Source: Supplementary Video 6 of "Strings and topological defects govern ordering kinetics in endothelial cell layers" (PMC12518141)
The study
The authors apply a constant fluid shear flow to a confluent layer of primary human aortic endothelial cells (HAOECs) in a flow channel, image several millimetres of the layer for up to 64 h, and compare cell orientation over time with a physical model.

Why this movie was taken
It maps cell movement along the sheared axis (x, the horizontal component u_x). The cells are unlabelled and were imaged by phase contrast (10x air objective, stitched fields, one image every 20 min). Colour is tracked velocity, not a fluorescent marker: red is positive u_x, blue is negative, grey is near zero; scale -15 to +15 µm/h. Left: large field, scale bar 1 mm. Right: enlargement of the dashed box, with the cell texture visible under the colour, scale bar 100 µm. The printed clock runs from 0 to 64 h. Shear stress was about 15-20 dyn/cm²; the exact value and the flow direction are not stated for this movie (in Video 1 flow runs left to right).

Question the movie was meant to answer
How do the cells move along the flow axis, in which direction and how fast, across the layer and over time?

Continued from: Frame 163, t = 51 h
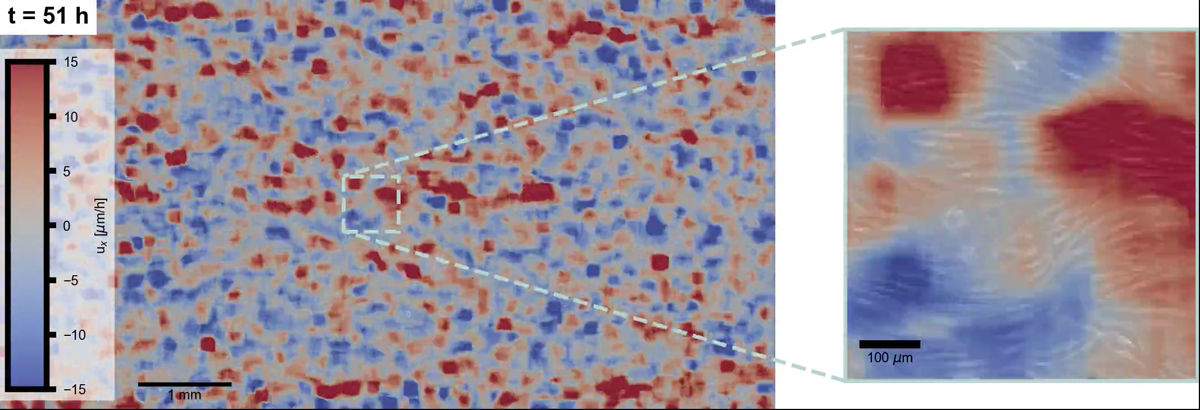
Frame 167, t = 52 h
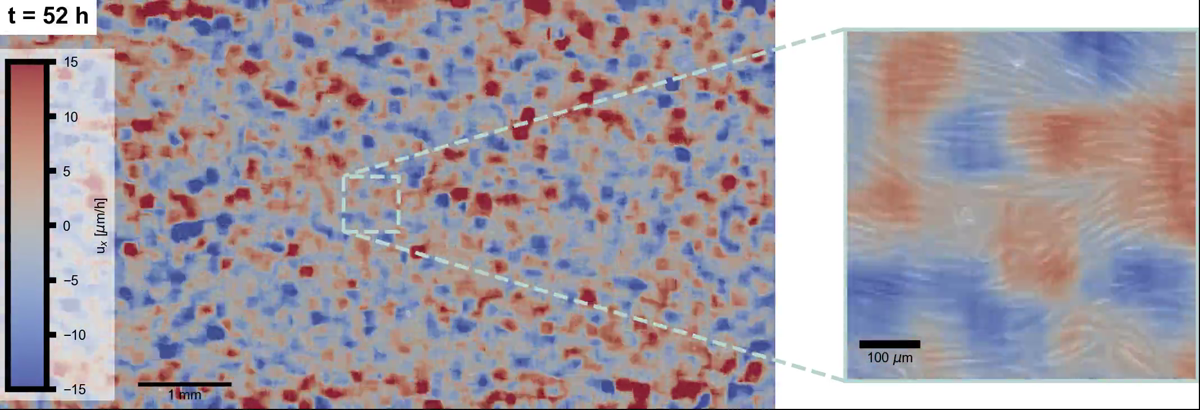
The monolayer holds its downstream drift, with about four-fifths of cells moving that way in companion tracking (Video 7), but the long leading row I described at 51 h does not last as fast migration. In the enlargement, its broad fast zone drops within one image to roughly 5-8 µm/h above the mean and stays ahead to 52 h. The 51 h zone was therefore probably much exaggerated by tracking, although slower drift there seems real. Just upstream, cells lying near the flow axis read strongly positive, strongly negative and strongly positive again in successive images, too fast for repolarisation.

Central cells, whose oblique texture is easier to track, stay ahead of the layer, and a pale feature beside them shifts roughly 10-15 µm downstream. The lower-left cells mostly lag, so neighbours still slide past one another, probably by remodelling junctions while keeping local polarity. Texture in patches that read zero also moves downstream, at about 3-4 µm/h, so a weakly lagging group need not be heading upstream.

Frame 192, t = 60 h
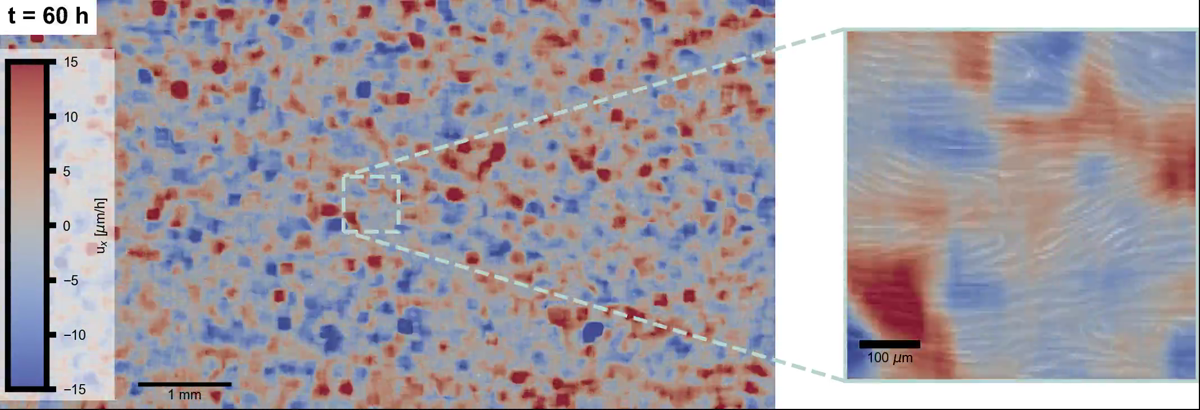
The monolayer completes most of its realignment and keeps drifting downstream as local differences calm. In the enlargement, most cells run along x or moderately oblique to it by 60 h, and the steep central and lower textures seen at 52 h are largely gone. Across the layer, companion maps of the same cells (Video 2) put about 95% within 30° of the flow, and companion tracking (Video 7) finds about 80-86% moving downstream at roughly 4-5 µm/h. Shear, neighbour alignment or both could turn the cells; a directed cue is probably also needed to choose downstream over upstream.

Local streams still turn over within hours. The lower-left cells lag to 53 h but no longer do by 55 h. Leading motion then spreads through the upper and central cells, forms a broad band by 58 h, and falls to weak, mixed motion by 59 h, probably as shared polarity and junctional pull lapse. The square lagging block at 53 h was probably mistracked, and the saturated lower-left zone at 60 h, where texture parallels x, may be exaggerated.

Across the layer, groups differing from the mean by 15 µm/h are sparser than at 52 h, so cells move more alike.

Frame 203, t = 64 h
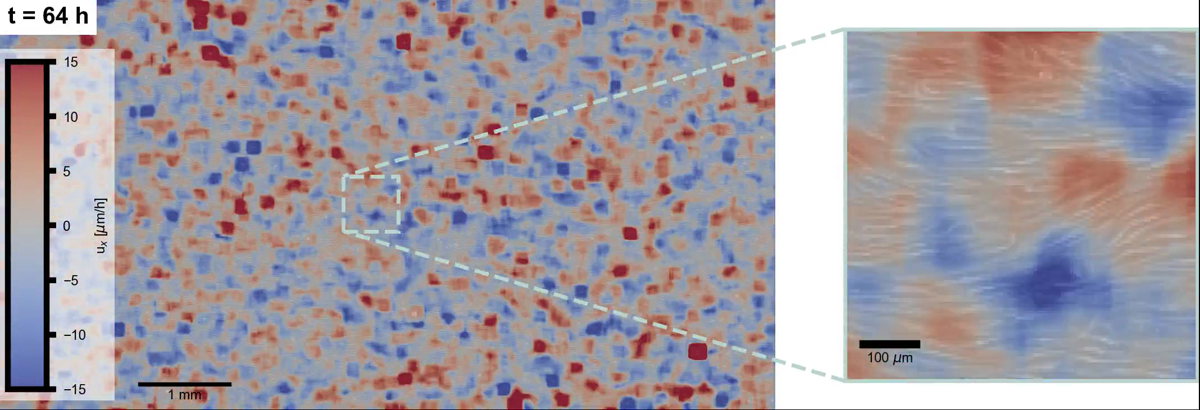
The monolayer reaches 64 h with most cells lying close to the flow axis and most drifting downstream. In companion data from the same cells, about 96% lie within 30° of the flow (Video 2) and 83-90% move downstream at 61-64 h (Video 7). An oblique patch right of centre keeps its local orientation, so alignment is incomplete. Differences from the shared drift are small: most cells in the enlargement lie within a few µm/h of the mean, and leading and lagging groups remain intermixed across the layer.

Those differences are brief. The lower-left leading group persists past 61 h, weakens by 62 h, vanishes, reappears at 63 h and is gone again. Its persistence makes some real extra speed at 60 h more likely, though not its saturated value. Lower central cells mostly lag weakly; the square leading block there at 63 h gives way within an image or two to strong lagging motion, too fast for repolarisation and probably mistracked.

Shear may thus orient cells and bias their drift downstream, while neighbour forces set short-lived departures from it. Tracking along such parallel texture is unreliable, so the late drift speed is less certain than its direction.

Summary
Endothelial cells crawl individually, but junctions bind them into a closed layer, so each cell's motion depends on its neighbours' pull. Under 20 dyn/cm² shear toward positive x, this layer stayed motile for 64 h and passed through two bouts of alignment and downstream drift. The map shows velocity relative to the layer's mean; companion movies of the same cells supply the drift (Video 7) and orientation (Video 2). From 0 to about 10 h, cells turned toward the flow, drift rose to about 6 µm/h, and patches of shared motion lengthened along x. From about 14-16 h the layer calmed; by 26-35 h drift was near zero and alignment at its lowest, yet local streams hundreds of micrometres long lasted for hours. From 38 h both recovered: by 60-64 h about 95% of cells lay within 30° of the flow and more than 80% moved downstream. Leading and lagging groups stayed intermixed throughout. Shear probably drives the alignment and may drive the drift, with neighbour forces setting local differences; forces and polarity were not imaged.

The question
Relative to the layer's mean, cells move both ways along the flow axis at all times, and the map averages within 1 µm/h of zero. That balance is not evidence of no net motion, because the mean appears to have been removed: cell texture in zero-reading patches moves downstream at a few µm/h, while fixed debris does not move. Companion tracking finds about 70% of cells moving downstream at 1-5 h, 85% at 8-12 h, about half at 26-35 h, and 80-90% at 50-64 h. Median drift is about 3, 6, 0 and 4-5 µm/h respectively. Half to two-thirds of the mapped area lies within 5 µm/h of the mean, with coherent streams 5-10 µm/h from it and some groups at or beyond 15 µm/h, where the scale saturates. The average difference is largest at 6-8 h (about 6 µm/h), falls to 4.3 by 28 h, recovers to 5.3 at 46-50 h and ends at 4.2; the late recovery is mostly short fluctuations or mistracking, since motion averaged over 3 h barely rises. Without a static control, shear's causal role cannot be settled.

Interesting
First, drift and alignment rise, fall and rise again together under constant shear. Aligned cells might turn a downstream bias into net motion, or one signal might control both. Other work reports downstream migration in large-vessel endothelium but upstream migration in confluent microvascular cells (PMC13731646). Confidence is high in the sequence, low in the cause; reversing or stopping flow at 10, 30 and 60 h, with Golgi position imaged, would test it.

Second, neighbouring cells form contrasting lanes that last for hours (24-27 h) or rebuild after collapsing (43 h). Many lagging lanes probably move slowly downstream rather than upstream. Contractile, aligned cells could drive them; traction microscopy with and without myosin inhibition would test it. Fast zones also travel farther than crawling allows (8-9 h), suggesting recruitment through junctional tension; confidence is moderate to low, and nuclear tracking with VE-cadherin perturbation could test it.

Third, patches of shared motion stay elongated along the flow even when cells are least aligned. Single maps look more compact late, but averaged over 3 h the patches are about twice as long as wide from 4 h to the end. Slow coupling along x may therefore outlast cell alignment, although u_x patches lengthen along x in any layer that transmits force. Correlation lengths of both velocity components, with and without flow, would separate these.

